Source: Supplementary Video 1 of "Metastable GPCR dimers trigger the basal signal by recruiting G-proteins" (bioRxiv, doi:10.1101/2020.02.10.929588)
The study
The authors image and track single molecules in the plasma membrane of living mouse L cells at 37°C, to study the β2-adrenergic receptor (β2AR, a G-protein-coupled receptor), its monomers and dimers, and how they relate to trimeric G-proteins, with and without drugs.

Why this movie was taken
It is a representative example, and the raw data for a figure panel, from dual-colour imaging of a resting cell (no agonist or inverse agonist). Green: the G-protein subunit Gαs fused to mGFP. Red: ACP-tagged β2AR labelled with the dye ATTO594; the receptor followed here is a monomer. Overlapping red and green appear yellow. Single panel, bottom membrane, total internal reflection fluorescence microscopy, with coloured circles overlaid on spots. The methods give 30 Hz (about 33 ms per image); replay is slowed 45x, so each image is repeated over many file frames. Image width 2 µm; no clock is described.

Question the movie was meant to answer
How do a single Gαs molecule and a single β2AR molecule move relative to each other in the membrane of an unstimulated cell?

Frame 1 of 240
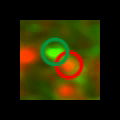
The plasma membrane of this resting L cell holds β2AR, a seven-helix receptor spanning the bilayer, and Gαs, the G-protein subunit that lipid modification and Gβγ normally hold on the cytoplasmic face. Because the two occupy the same thin sheet, lateral diffusion should bring them together by chance. From other work, agonist-bound receptor makes Gαs swap GDP for GTP, and Gαs then stimulates adenylyl cyclase. β2AR also has some basal activity without ligand, so receptor and G-protein might meet before any hormone arrives. Whether they are stably precoupled or only collide briefly is a long-standing question, and following one molecule of each can address it directly.

At the start the tracked pair is apart: the Gαs-mGFP and the ATTO594-labelled β2AR monomer are centred roughly 0.5 µm from each other, far beyond molecular contact, so this pair is not precoupled now. Each spot is blurred by diffraction to hundreds of nanometres, so even later overlap would show proximity within the optical limit, not binding by itself. At least two other receptor spots lie nearby, one at the edge of the field and one below the tracked receptor, along with fainter Gαs signal, so the tracked molecules have other potential partners within a micrometre or so.

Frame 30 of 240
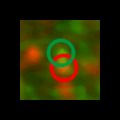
Gαs and the receptor are both diffusing in the membrane, and their separation has shrunk from about 0.5 to 0.4 µm. Each moved roughly 0.15 µm, Gαs mainly sideways and the receptor toward the side Gαs came from. An untracked receptor nearby moved a similar distance, so steps of this size need no attraction between the pair. If only one or a few 33 ms images have passed, which the replay suggests but no clock confirms, they fit the diffusion expected of membrane proteins, driven by thermal agitation of the lipids.

The two still have distinct centres, and the mixed signal between them is probably just their blurred edges overlapping, so this is an approach, not an encounter. The Gαs-mGFP spot is much dimmer. Single-fluorophore fluctuation or smearing by movement during the exposure could explain that; a second mGFP leaving the spot is also possible. Dimming alone does not report activation or release from the membrane.

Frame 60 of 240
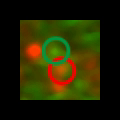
Gαs and the β2AR monomer have drifted apart again, so their approach ended without a resolvable encounter. Their separation has gone from about 0.4 back to 0.5 µm, Gαs having moved roughly 0.13 µm and the receptor somewhat less, in diverging directions. The jump comes in one step, after the earlier image was held unchanged. This interval is therefore probably a single 33 ms exposure, firming up the earlier timing guess. A reversal this quick fits independent thermal diffusion, with no sign of the receptor capturing or drawing in Gαs, though one step cannot exclude weak attraction.

Gαs now lies about as far from the bystander receptor on its other side as from the tracked one, showing that it samples several possible partners. That bystander looks brighter and more compact, probably because it moved less during the exposure; dye fluctuation or a second labelled receptor joining it are alternatives.

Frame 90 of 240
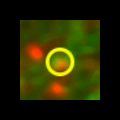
Gαs and the β2AR monomer have now met within optical resolution: their two spots have merged into one cluster of partly mixed signal, which the authors mark with a single shared circle. Both partners moved, Gαs by roughly 0.2 µm and the receptor by about 0.1 µm, closing the gap from about 0.5 µm to under 0.2 µm. For a single 33 ms image, the likely interval, the Gαs step alone would correspond to a diffusion coefficient of a few tenths of a µm²/s, ordinary for a membrane protein. Chance collision is therefore enough to explain the approach.

The Gαs signal still sits slightly to one side of the receptor peak, so the molecules may be bound, in brief contact or merely passing within a couple of hundred nanometres; localisation error in such dim spots could also create this offset. If they bind, they should move together in later images. No ligand is present, so basal receptor activity could make this encounter productive, but neither nucleotide exchange nor activation is visible here.

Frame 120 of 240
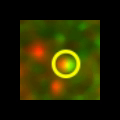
Gαs and the β2AR monomer remain neighbours in a second distinct image, but they have not clearly moved as one unit. The receptor has shifted by only about 0.07 µm, whereas the Gαs signal has crossed from one side of it to the other, an apparent step of about 0.3 µm. Their centres are still only about 0.13 µm apart, unchanged within error from the first shared image. The authors' shared circle has moved largely because Gαs has.

If this is the same Gαs, the swap of sides fits a mobile protein diffusing past or around the receptor better than rigid attachment. The previous Gαs position was dim and uncertain, however, so localisation error may exaggerate the step, and another Gαs-mGFP could have taken its place. A brief contact between exposures is also possible but unresolved.

Gαs-mGFP is now much brighter, weakening the idea of lasting loss of a fluorophore; less motion blur or single-molecule fluctuation probably explains this, and it is no sign of activation.

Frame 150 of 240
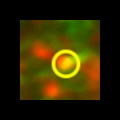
Gαs and the β2AR monomer stay together for a third distinct image, probably about 0.1 s in all, in their tightest overlap so far. Their centres lie just under 0.1 µm apart, against about 0.13 µm before, a difference within localisation error. Both shifted by only 0.06-0.07 µm and in roughly the same direction, while the bystander receptors moved about 0.1-0.15 µm in other directions, so drift of the whole field does not explain it. This is a first hint of joint movement, but too small to establish it.

From their earlier steps, the receptor diffuses at about 0.1 µm²/s and Gαs at about 0.3 µm²/s. At those rates, two non-binding molecules would stay this close for two more images in only about 10-20% of chance encounters. In other work, a membrane protein used as a non-binding reference gave chance overlaps averaging about 19 ms (PMC5913388). Brief binding is therefore more plausible, but one event cannot exclude chance or confinement in a shared membrane compartment.

Another Gαs signal extends from just beside the pair, so exchange of one Gαs for another remains possible. A broad receptor signal has also appeared nearby, probably from a fast-moving or newly arrived molecule. With no agonist present, any binding here would reflect the unliganded receptor.

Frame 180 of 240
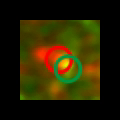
Gαs and the β2AR monomer are coming apart: the authors now give each its own circle, with centres about 0.3 µm apart. The circles hide part of both spots, and the peaks still visible are nearer 0.2 µm apart, so separation is only beginning. The receptor moved about 0.1 µm one way and Gαs roughly 0.05-0.15 µm the other, steps no larger than those before the meeting. The association thus spanned only three distinct images, probably about 0.1 s. It was transient rather than a lasting precoupled complex, and the joint movement expected of a bound pair never appeared clearly.

Thermal motion could pull apart a weakly bound complex of unliganded receptor and G-protein, but neighbours that never bound could part the same way. Bright mixed signal remains between the two circle centres, so another meeting is possible. Release does not show whether Gαs exchanged nucleotide.

As it leaves Gαs, the receptor approaches the bystander receptor on its other side, from about 0.6 to 0.45 µm, still well short of contact. The bystander below has dimmed sharply, probably from dye fluctuation, bleaching or motion blur. The extra Gαs signal beside the pair has gone, so a swap of Gαs molecules cannot be excluded.

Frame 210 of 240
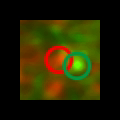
Gαs has left the β2AR monomer, and the two are separate molecules again, about 0.45 µm apart, close to their spacing before they met. Nearly all of this parting is due to Gαs, which stepped about 0.25 µm away while the receptor's marked position did not change. The mixed signal between them has gone, so the overlap seen last time was the end of the encounter rather than the start of another. A step of this size resembles those before the meeting, so thermal diffusion is enough to explain it, and Gαs shows no sign of having been slowed afterward.

The bright bystander receptor beside the tracked one, present in every image until now, has vanished from its place. Bleaching or blinking of its single dye, or a fast move blurred during the exposure, could explain this. A merger of the two receptors is less likely, because the tracked receptor became dimmer, not brighter. Losing one of two close receptors makes the tracked receptor's identity somewhat less certain.

Gαs-mGFP is now bright and compact, probably because it moved little during this exposure. The tracked receptor's dimming, from motion blur or dye fluctuation, does not report inactivation. The bystander below has brightened again, which argues against the bleaching suggested earlier, unless another receptor replaced it.

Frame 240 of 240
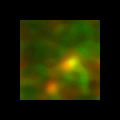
The membrane again holds Gαs and a β2AR signal together within optical resolution: their peaks lie only about 0.1 µm apart, against about 0.45 µm before, in one cluster of mixed signal. If these are the same molecules, the receptor moved about 0.2 µm and Gαs about 0.1 µm. Steps of that size are ordinary for them, so diffusion could bring about a second meeting without attraction.

This is a new image rather than a repeat of the earlier association. The neighbouring bystander receptor that was bright then is still absent, the lower one lies within about 0.06 µm of its last position, and the Gαs signal trailing from the pair runs in a different direction. However, the authors' circles are gone, so the molecules' identities are not confirmed. The movie ends on this image, so whether the overlap lasts cannot be judged. A chance crossing or a different Gαs is possible.

The movie therefore supports one brief association, probably about 0.1 s, between a mobile Gαs and an unliganded receptor monomer, followed by a possible re-encounter. It is compatible with transient binding but does not prove it, nor does it show G-protein activation.

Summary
Β2AR spans the plasma membrane and Gαs is held on its cytoplasmic face, so thermal diffusion within the same sheet repeatedly brings them near each other. Here Gαs-mGFP and one unliganded receptor monomer began about 0.5 µm apart, drew in to about 0.4 µm, then separated again (frames 1-60). They first shared one optical spot at frame 90, with centres about 0.12 µm apart. They stayed about 0.13 µm apart at frame 120 after Gαs changed sides, and were just under 0.1 µm apart at frame 150. At frame 180 they were parting, and by frame 210 they were about 0.45 µm apart. A bright bystander receptor next to the pair disappeared at frame 210.

The movie holds nine distinct images. At 33 ms each, the association lasted three images, about 0.1 s, and the whole movie covers roughly 0.3 s. In the last image (frame 240) a close pair appears again, about 0.1 µm apart and uncircled. It is a new image, not a replay, but the movie ends there. No activation is visible.

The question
Partly answered. Gαs and the receptor monomer each diffuse independently, come together, stay close for about three images and separate. Steps were mostly 0.05-0.2 µm for the receptor and 0.05-0.3 µm for Gαs, giving rough diffusion coefficients of 0.1 and 0.3 µm²/s. Frames 1-60 show them apart, 90-150 together, and 180-210 parting. This argues against a lasting precoupled complex for this pair and shows that close approach needs no agonist.

It does not prove binding. The spots are diffraction-blurred, and joint movement was at most hinted at (frame 150). At these diffusion rates, non-binding molecules would stay this close for three images in roughly 10-20% of chance encounters. In related work, overlaps of a non-binding reference protein averaged about 19 ms (PMC5913388), so 0.1 s is suggestive. Frame 240 suggests another approach, but the molecules' identities are unconfirmed. One pair cannot give a binding lifetime; many events, compared with chance overlaps, are needed.

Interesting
First, Gαs may meet the receptor again soon after leaving (frame 240), perhaps because membrane compartments favour re-encounter. My confidence is low, since a different Gαs or receptor could be involved and only one image shows it. Longer tracks, compared with simulated diffusion and with cells whose actin skeleton is perturbed, would test this.

Second, the receptor took only small steps, about 0.06-0.07 µm, between frames 90 and 150 while Gαs was beside it, so it may have been slowed or confined. Confidence is low: bystander receptors took some steps as small, and the tracked receptor also stayed put at frame 210 as Gαs moved off. Faster imaging could compare receptor mobility with and without Gαs nearby, including an uncoupling receptor mutant.

Third, the lower bystander receptor carries faint mixed signal at frames 180 and 240, so it may have its own Gαs neighbour, as expected if encounters are common. Confidence is very low, because that Gαs signal hardly exceeds the background fluctuations, and channel bleed-through could also contribute. Tracking all spots, with single-label controls and a non-interacting membrane protein, would show whether such overlaps exceed chance.

